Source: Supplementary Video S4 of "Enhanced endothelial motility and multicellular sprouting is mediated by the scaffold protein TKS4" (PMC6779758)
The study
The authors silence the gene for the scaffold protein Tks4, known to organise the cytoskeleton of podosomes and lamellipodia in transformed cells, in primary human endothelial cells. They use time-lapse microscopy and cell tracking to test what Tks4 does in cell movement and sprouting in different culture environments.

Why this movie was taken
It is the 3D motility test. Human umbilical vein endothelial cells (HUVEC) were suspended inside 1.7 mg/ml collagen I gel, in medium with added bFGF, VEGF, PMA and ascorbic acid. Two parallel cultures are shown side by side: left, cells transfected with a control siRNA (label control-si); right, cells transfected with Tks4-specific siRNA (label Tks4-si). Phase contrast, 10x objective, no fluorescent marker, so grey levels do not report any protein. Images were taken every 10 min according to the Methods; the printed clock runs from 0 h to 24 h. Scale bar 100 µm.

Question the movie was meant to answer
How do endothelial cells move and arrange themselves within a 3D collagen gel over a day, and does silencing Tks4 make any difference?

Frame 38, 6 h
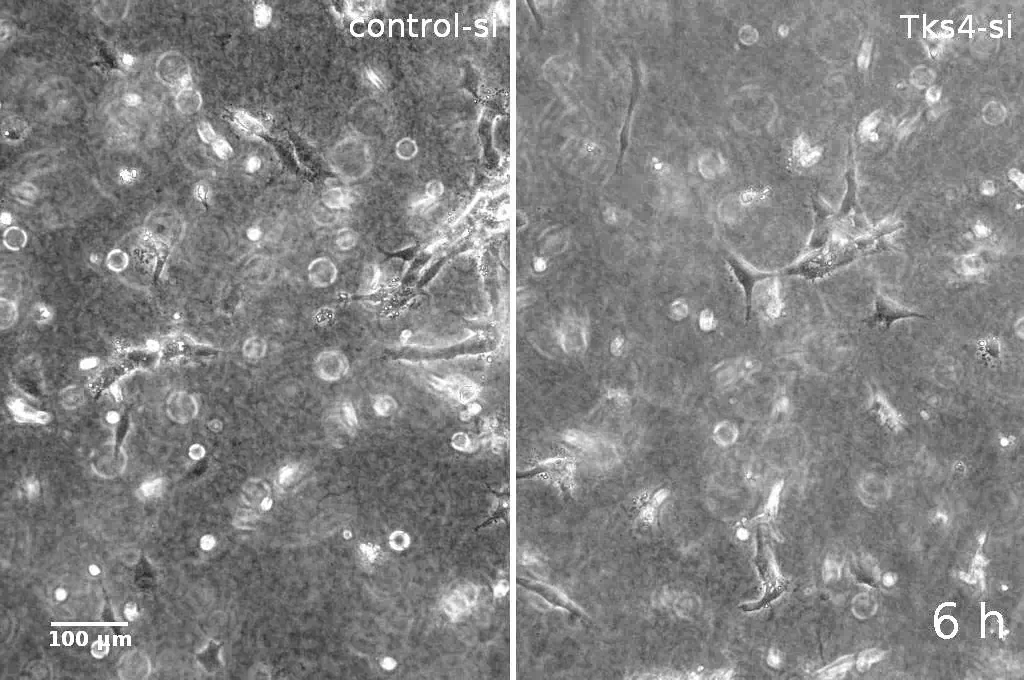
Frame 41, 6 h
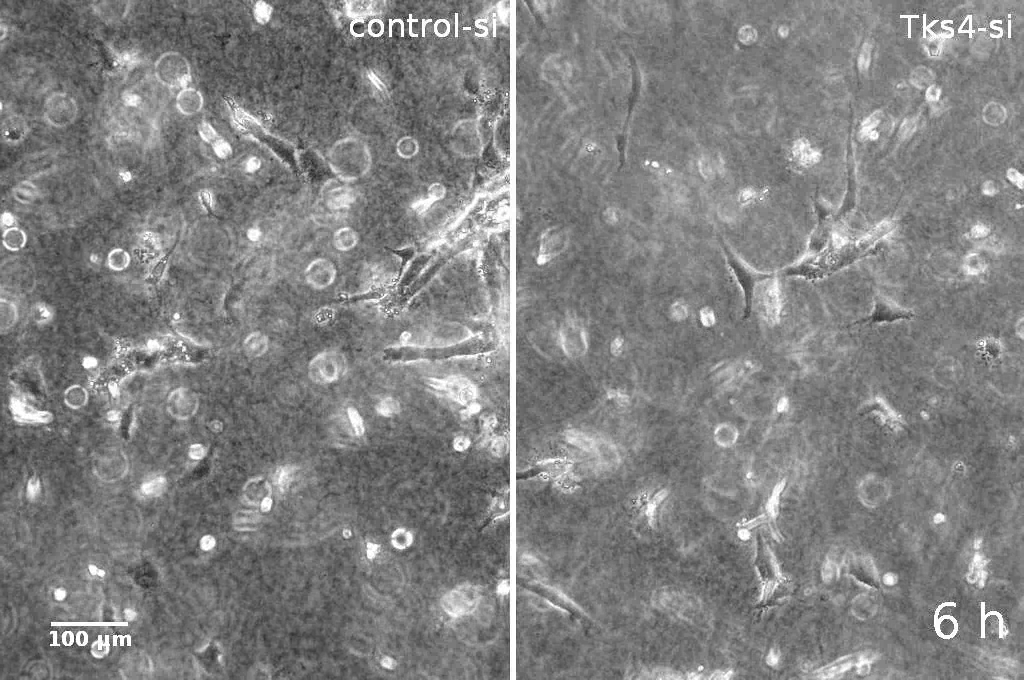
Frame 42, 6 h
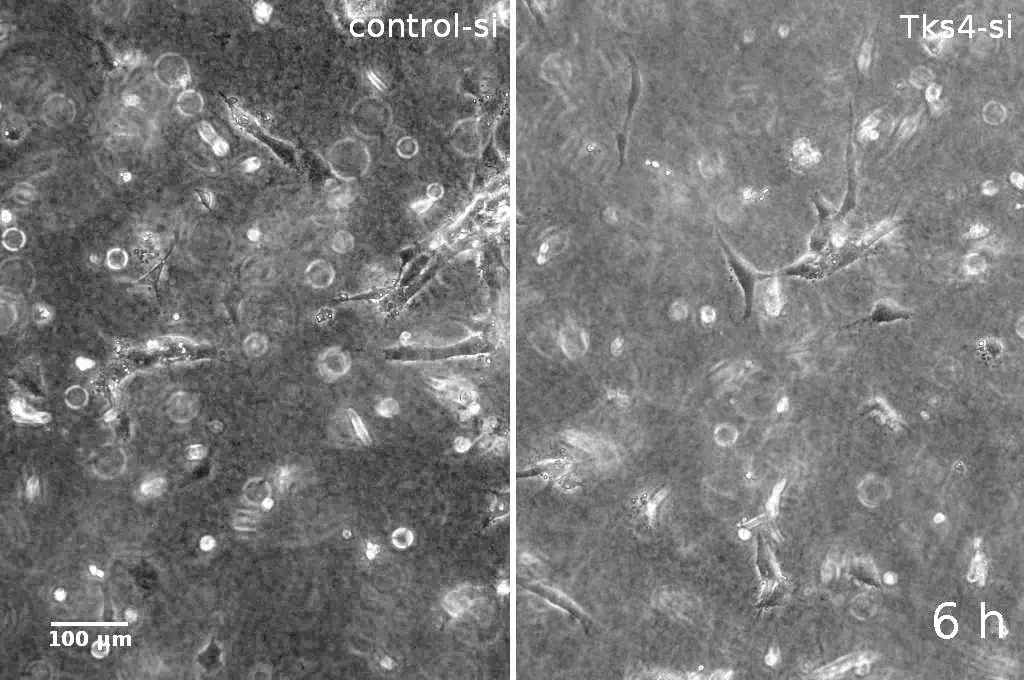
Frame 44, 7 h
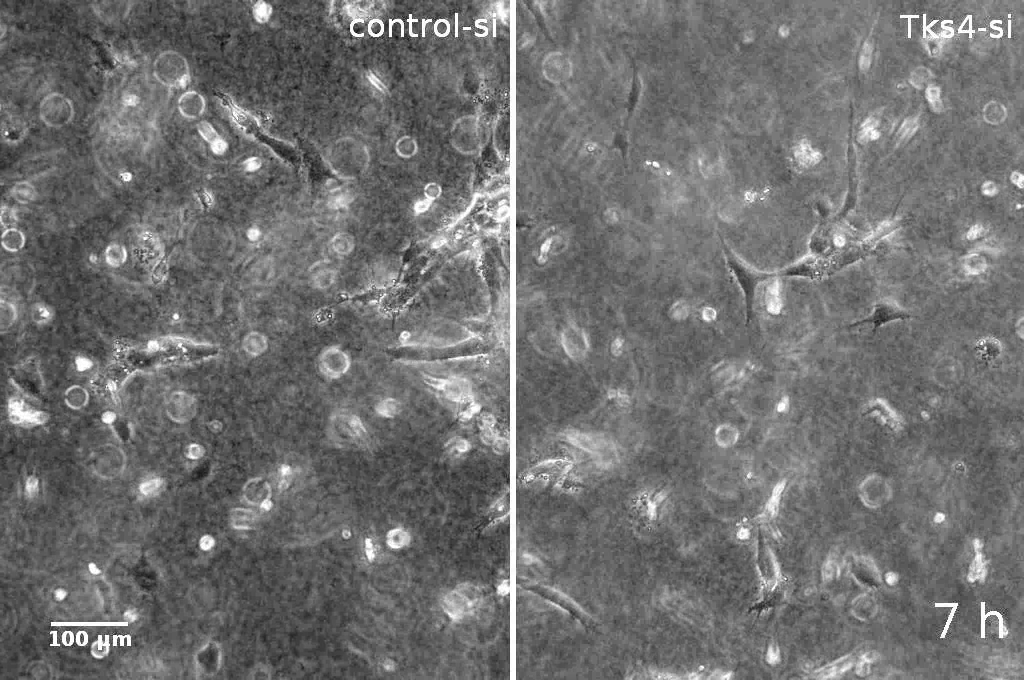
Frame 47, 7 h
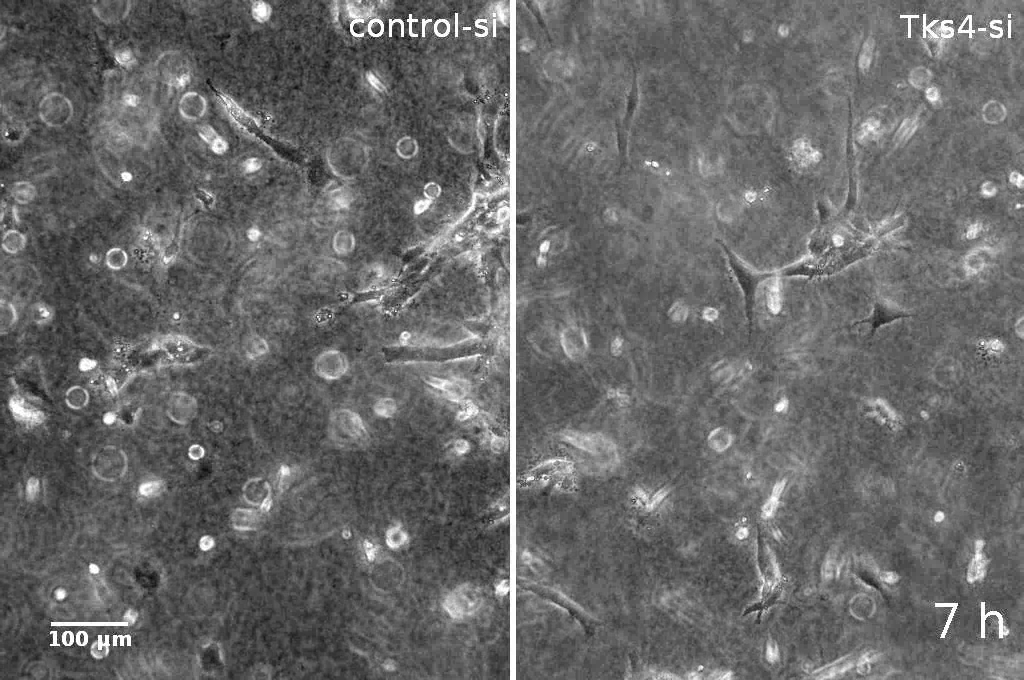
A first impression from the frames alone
The same round cell position is reached twice by the left-hand cluster, and becomes the meeting point of two groups. Seen: at about frame 35 the left-hand cluster's arm reaches the outline of a round cell and then withdraws. A round body at the same place, relative to its neighbours, is the one flanked by both tips from about frame 124 to the end. The notes describe these as two events without linking them. Two contacts about 14 h apart, plus an approach from the opposite side, make a local attraction or a pre-aligned fibre path worth testing. Inference: the round cell may secrete a cue, serve as an adhesive relay, or sit on a track opened by the first arm. It may also block both tips or merely overlie a hidden join.

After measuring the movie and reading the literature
Cell arm twice reaches one round body
In one collagen-gel culture, an arm from a group of vessel-lining cells twice extended to the same round body and a second group later arrived from the other side, but the arm lay on different sides of the body each time, so this one event is best read as ordinary extend-and-retract searching rather than a targeted meeting point.

A cluster of control endothelial cells at the left of the panel sends an arm to the right, reaches the outline of a round body, pulls back, and hours later extends again; meanwhile a chain from the right border grows toward the same spot. Does the round body draw them? Depth, junctions and fibres were not imaged, so contact and cause are untested, and this is one event in one culture.

The sequence itself is seen. The round body can be followed from frame 18 to 150 and moves only a few pixels, so it is the same one at both visits. Before that a ring lay about 20 um away. The left tip is at its edge in frames 29-35, 23-60 um short in 37-102, and back at 103 and from 109 on. The right tip arrives at about 118-126 and stays. The pause is 11-12 h rather than 14 h.

The link to the body is weaker. On the first visit the arm runs level to the lower left of the body; on the lasting second visit it climbs along the upper left, 18-22 px from the centre of a ring of 9-10 px radius. The paths are about 17 um apart there, which argues against docking and against simple reuse of the track, although the first fine process of the second approach, frames 99-103, lies near the old path.

The return alone needs no attraction. When the observed tip positions are dropped at random on the real map of round bodies, a body met on the first visit is met on the second in 70-76% of cases, because the arm kept its axis. The meeting of three tips at one body goes against pure chance: 0.5-2.6% overall, 5-17% given the first visit. That figure is for an event chosen after viewing, and ignores that the two arms face each other. Both late tips also stay, which passing by does not explain.

One other arm in this panel passes a ring, withdraws and ends at its rim. In 1 of 2 other movies, with macrophages, arms come beside a body and leave repeatedly.

Touch, retract and retouch is known for endothelial cells on compliant gels and is modelled from matrix strain. The paper notes longer chains here but plots only tracks, speed and displacement.

I commit to ordinary cyclic searching past a bystander, about 65%, with traction between the two groups as the main rival, about 20%.

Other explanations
1. Traction through the matrix aligns the two arms toward each other, with or without help from the body (about 20%). For: three tips converge beyond random placement; endothelial pairs on compliant gels touch, separate and retouch. Against or untested: no strain or fibre image; body does not move clearly toward the arm on contact. 
2. Track or aligned fibres left by the first arm (about 5%). For: faint lines between tip and body at 38-41; process at 99-103 near y 352, close to the first path. Against: the lasting arm has another slope and is 17 um away at the body. 
3. Cue or adhesive relay from the round body (about 5%). For: two late tips stay, three tips converge; ring texture changes at 36-38 as the arm withdraws, one event. Against: return expected without attraction, left tip runs past the rim, sides differ. 
4. Body blocks both tips or overlies a hidden join (about 5%). For: right tip stops at the right rim. Against: late left ridge is above the body. Not excluded. 
5. Different body at the two visits: rejected for frames 18-150.

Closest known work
PMC4133044 (opened, passages), the nearest: reports from Reinhart-King 2008 that adjacent endothelial cells on gels of intermediate stiffness repeatedly attach and detach, and models this from matrix strain. Same: touch, retract, retouch. Differs: 2D, two spread cells, no round bystander. 
PMC8077938 (opened, passages): describes the same contact, separate, retouch behaviour and models a motile cell repeatedly contacting a stationary one. Differs: 2D theory. 
PMC12702683 (opened, passages): zebrafish tip cells extend and retract before moving directly to the target. Differs: in vivo, Cxcl12b cue. 
PMC6946139 (abstract only): growing and retracting endothelial protrusions with matrix displacement. 
Left as new: only a single 3D HUVEC example with a round body at the meeting place. The original 2008 paper and the guidance-tunnel work were not found by search.

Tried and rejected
Plain kymographs were too cluttered to time the tip, so ridge tracing was used. The first ring tracker lost the body in frames 10-15 and under-read the radius at 95-118; the second is still unreliable in 12-17. Tip tracing is capped at x 244, so passage beyond it was checked by unwrapping around the body and by eye. The unwrapped dark-angle readout did not pick out the arm cleanly at 103-106. The S5 dark-pixel count does not separate touching from passing. The random tests treat the panel as uniform and the three tips as a rigid set. The return rate over many arms and bodies was not counted.

